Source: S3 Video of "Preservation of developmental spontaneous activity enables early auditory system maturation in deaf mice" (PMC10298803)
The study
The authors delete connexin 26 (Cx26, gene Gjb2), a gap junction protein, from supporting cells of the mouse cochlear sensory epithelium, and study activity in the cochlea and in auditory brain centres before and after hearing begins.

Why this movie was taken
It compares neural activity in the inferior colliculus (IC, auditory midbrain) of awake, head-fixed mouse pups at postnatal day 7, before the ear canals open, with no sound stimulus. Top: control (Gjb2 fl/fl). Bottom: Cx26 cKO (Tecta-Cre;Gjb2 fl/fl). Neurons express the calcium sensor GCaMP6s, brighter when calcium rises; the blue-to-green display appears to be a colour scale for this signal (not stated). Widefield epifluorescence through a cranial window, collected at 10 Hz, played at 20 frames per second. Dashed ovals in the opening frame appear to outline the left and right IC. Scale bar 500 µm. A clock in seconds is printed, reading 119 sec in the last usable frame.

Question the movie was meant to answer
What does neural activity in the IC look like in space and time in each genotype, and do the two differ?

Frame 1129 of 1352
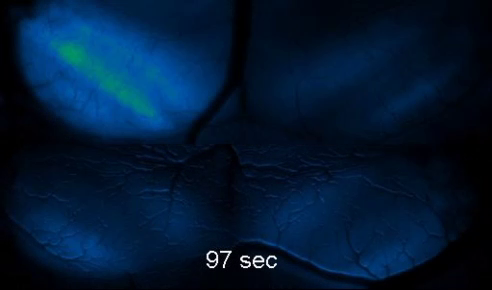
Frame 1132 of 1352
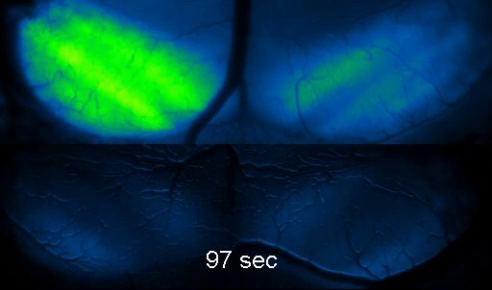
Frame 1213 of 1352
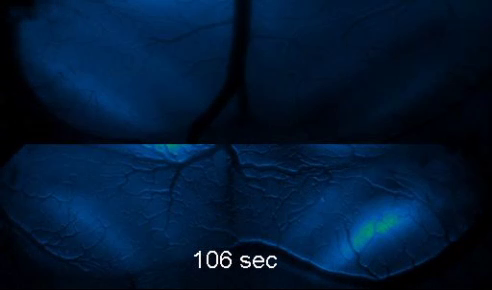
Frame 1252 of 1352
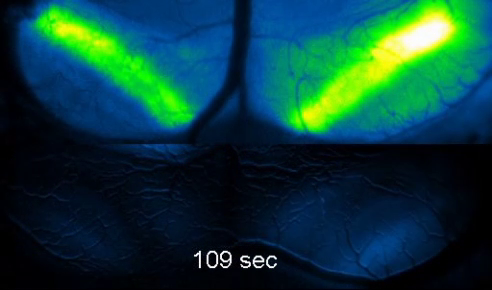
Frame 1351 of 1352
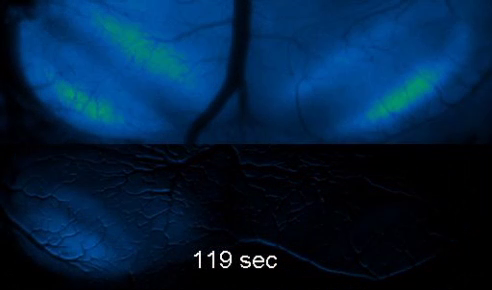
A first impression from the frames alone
The weaker lobe joins late at the mirror-image tonotopic place, not just with weaker amplitude. Seen: at frame 1242 one lobe has a strong, wide single band while the mirror band opposite is thin and weak. Ten frames later (about 1 s at 10 Hz) the weaker lobe is strongly active along the same band. A related dominance handover at matched places occurs at frames 613 to 625, and in the staged decay at 835 to 862. Known: crossed and uncrossed brainstem relays take milliseconds, so relay delay cannot explain a lag of about 1 s. Inference: either the second ear fires at the matching place soon after the first, or central circuits or efferents raise gain at that frequency. Two independent cochleas would not be expected to choose matching places often. Supralinear GCaMP6s or a stronger second volley from the same ear are simpler alternatives.

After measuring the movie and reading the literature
Weaker midbrain side starts together, then re-ignites
In one event in one control pup before hearing, the weaker side of the auditory midbrain did not join late: it lit up together with the stronger side, faded, and then flared again in roughly the same pitch zone, perhaps because the other ear fired its own burst, which was not tested.

The test that would settle the cause, silencing one ear, cannot be run on this movie, and the test of place matching came out against anything special. What follows separates what is seen from what is inferred.

Before hearing, each cochlea produces bursts that light up bands in the inferior colliculus. Because the pathway is mostly but not wholly crossed, one ear should give a strong band opposite and a weak one on its own side (established knowledge). The first reader saw, in the control pup, a strong right band with a thin left partner and, a second later, a strong left band, and read this as the weaker side joining late.

The brightening is real; the reading is wrong. A few frames earlier both lobes light up together, with equal onsets within the 0.3 s sampling. Joint onset is the rule: 12 of 13 control and 11 of 14 cKO episodes starting from quiet agree within 0.3 s. In a count of all rises the picture is blurrier, 44 of 106 in control, because events overlap.

In this event the left band fades from 85 to 57 display units while the right holds near 180; then the left climbs to 170 while the right rises from 176 to 208. The left/right ratio of increments is 0.19-0.42 in the first step and 3.35-3.76 in the second. So a second volley, biased to the left, follows a first that was bilateral. The left never overtakes the right, and the second increment is centred 7-13 pixels from the first, so place is overlapping, not identical.

The simplest account is that one ear fired, then the other. This is inference: colours are uncalibrated and a central source is not excluded. I first took the widening of the left band as support, but across episodes the weak band is narrower in only 2 of 7 control and 4 of 9 cKO cases, so I dropped it.

True reversals at the same place within 2.1 s are uncommon: 3 of 16 bilateral control and 2 of 14 cKO episodes. Opposite-dominance pairs match in place in 8 of 23 control cases, not above time-shifted (p=0.07) or place-shuffled (p=0.23) data, and 2 of 10 in the cKO. A lagged correlation near 1.8 s depends on an assumed ipsilateral share and a lag chosen afterwards.

Fig 5b shows a panel resembling this event, and Fig 5c shows variable dominance, which the authors ascribe to random release in the cochlea. Tonotopic bilateral coupling and its need for efferent feedback are published (PMC8079389). What remains is probably an ordinary sequence of bursts in one pup.

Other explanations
(1) Same ear again, with sensor or display nonlinearity hiding a rise on the right: about 15%. For: the right does rise, and sits high on the scale. Against: no white clipping at 1240-1249; the increment ratio changes about 8- to 18-fold; the left had faded while the right held.
(2) A central source acting mainly on the left IC, or a change of central gain: about 10%. Not tested; nothing in the movie separates it from a second ear.
(3) Efferent or other coupling raising the chance that the second ear fires at the matched place: about 10% as a contributor, compatible with the best account. For: efferents are needed for tonotopic bilateral coupling at this age (PMC8079389); after unmixing, control left rises follow right rises by about 1.8 s at the same place (r=0.23, 97.5th percentile 0.12; survives dropping each of six listed episodes). Against: it depends on the assumed ipsilateral share (0.28 at 0.2, 0.07 at 0.8), the lag was picked afterwards, one direction only, not clear in the cKO, and discrete pairs do not beat place shuffling.
(4) Slow relay or late recruitment: about 2%; the first onset has no lag.
(5) Movement, focus or frame artefact: about 2%; one band changes in one lobe.

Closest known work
PMC8079389 (Wang et al. 2021; opened in part) is nearest: widefield IC imaging at 10 Hz, mirror-symmetric tonotopic left-right correlation peaking at P3-P7, reduced by alpha9/alpha10 knockout, SK2 block or silencing of olivocochlear neurons. Same: bilateral activity at matched places, with an efferent mechanism already proposed. Left as new: only the description of a second, oppositely biased volley within one event, absent from the parts I read.
PMC10298803 (source, opened in part): dominance varies from event to event.
PMC9061965 (opening only): ipsilateral responses and binaural summation in mouse dorsal IC.
Two earlier papers on prehearing IC imaging, recalled from memory, did not come up in search and remain untested leads.

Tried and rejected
Late recruitment: rejected by equal onset. White clipping of the right lobe: not found at 1240-1249. Duplicate frames: none. Band width as a marker of which ear drives: failed, 2 of 7 and 4 of 9. Unmixing the ears with an assumed ipsilateral share: a peak near +1.8 s that depends on the share and is not matched by pair counts. 'Truly late partner' list: set aside, since many entries pair separate later events. First run of the episode count crashed and was rerun with the onset function made robust and partner signal averaged.

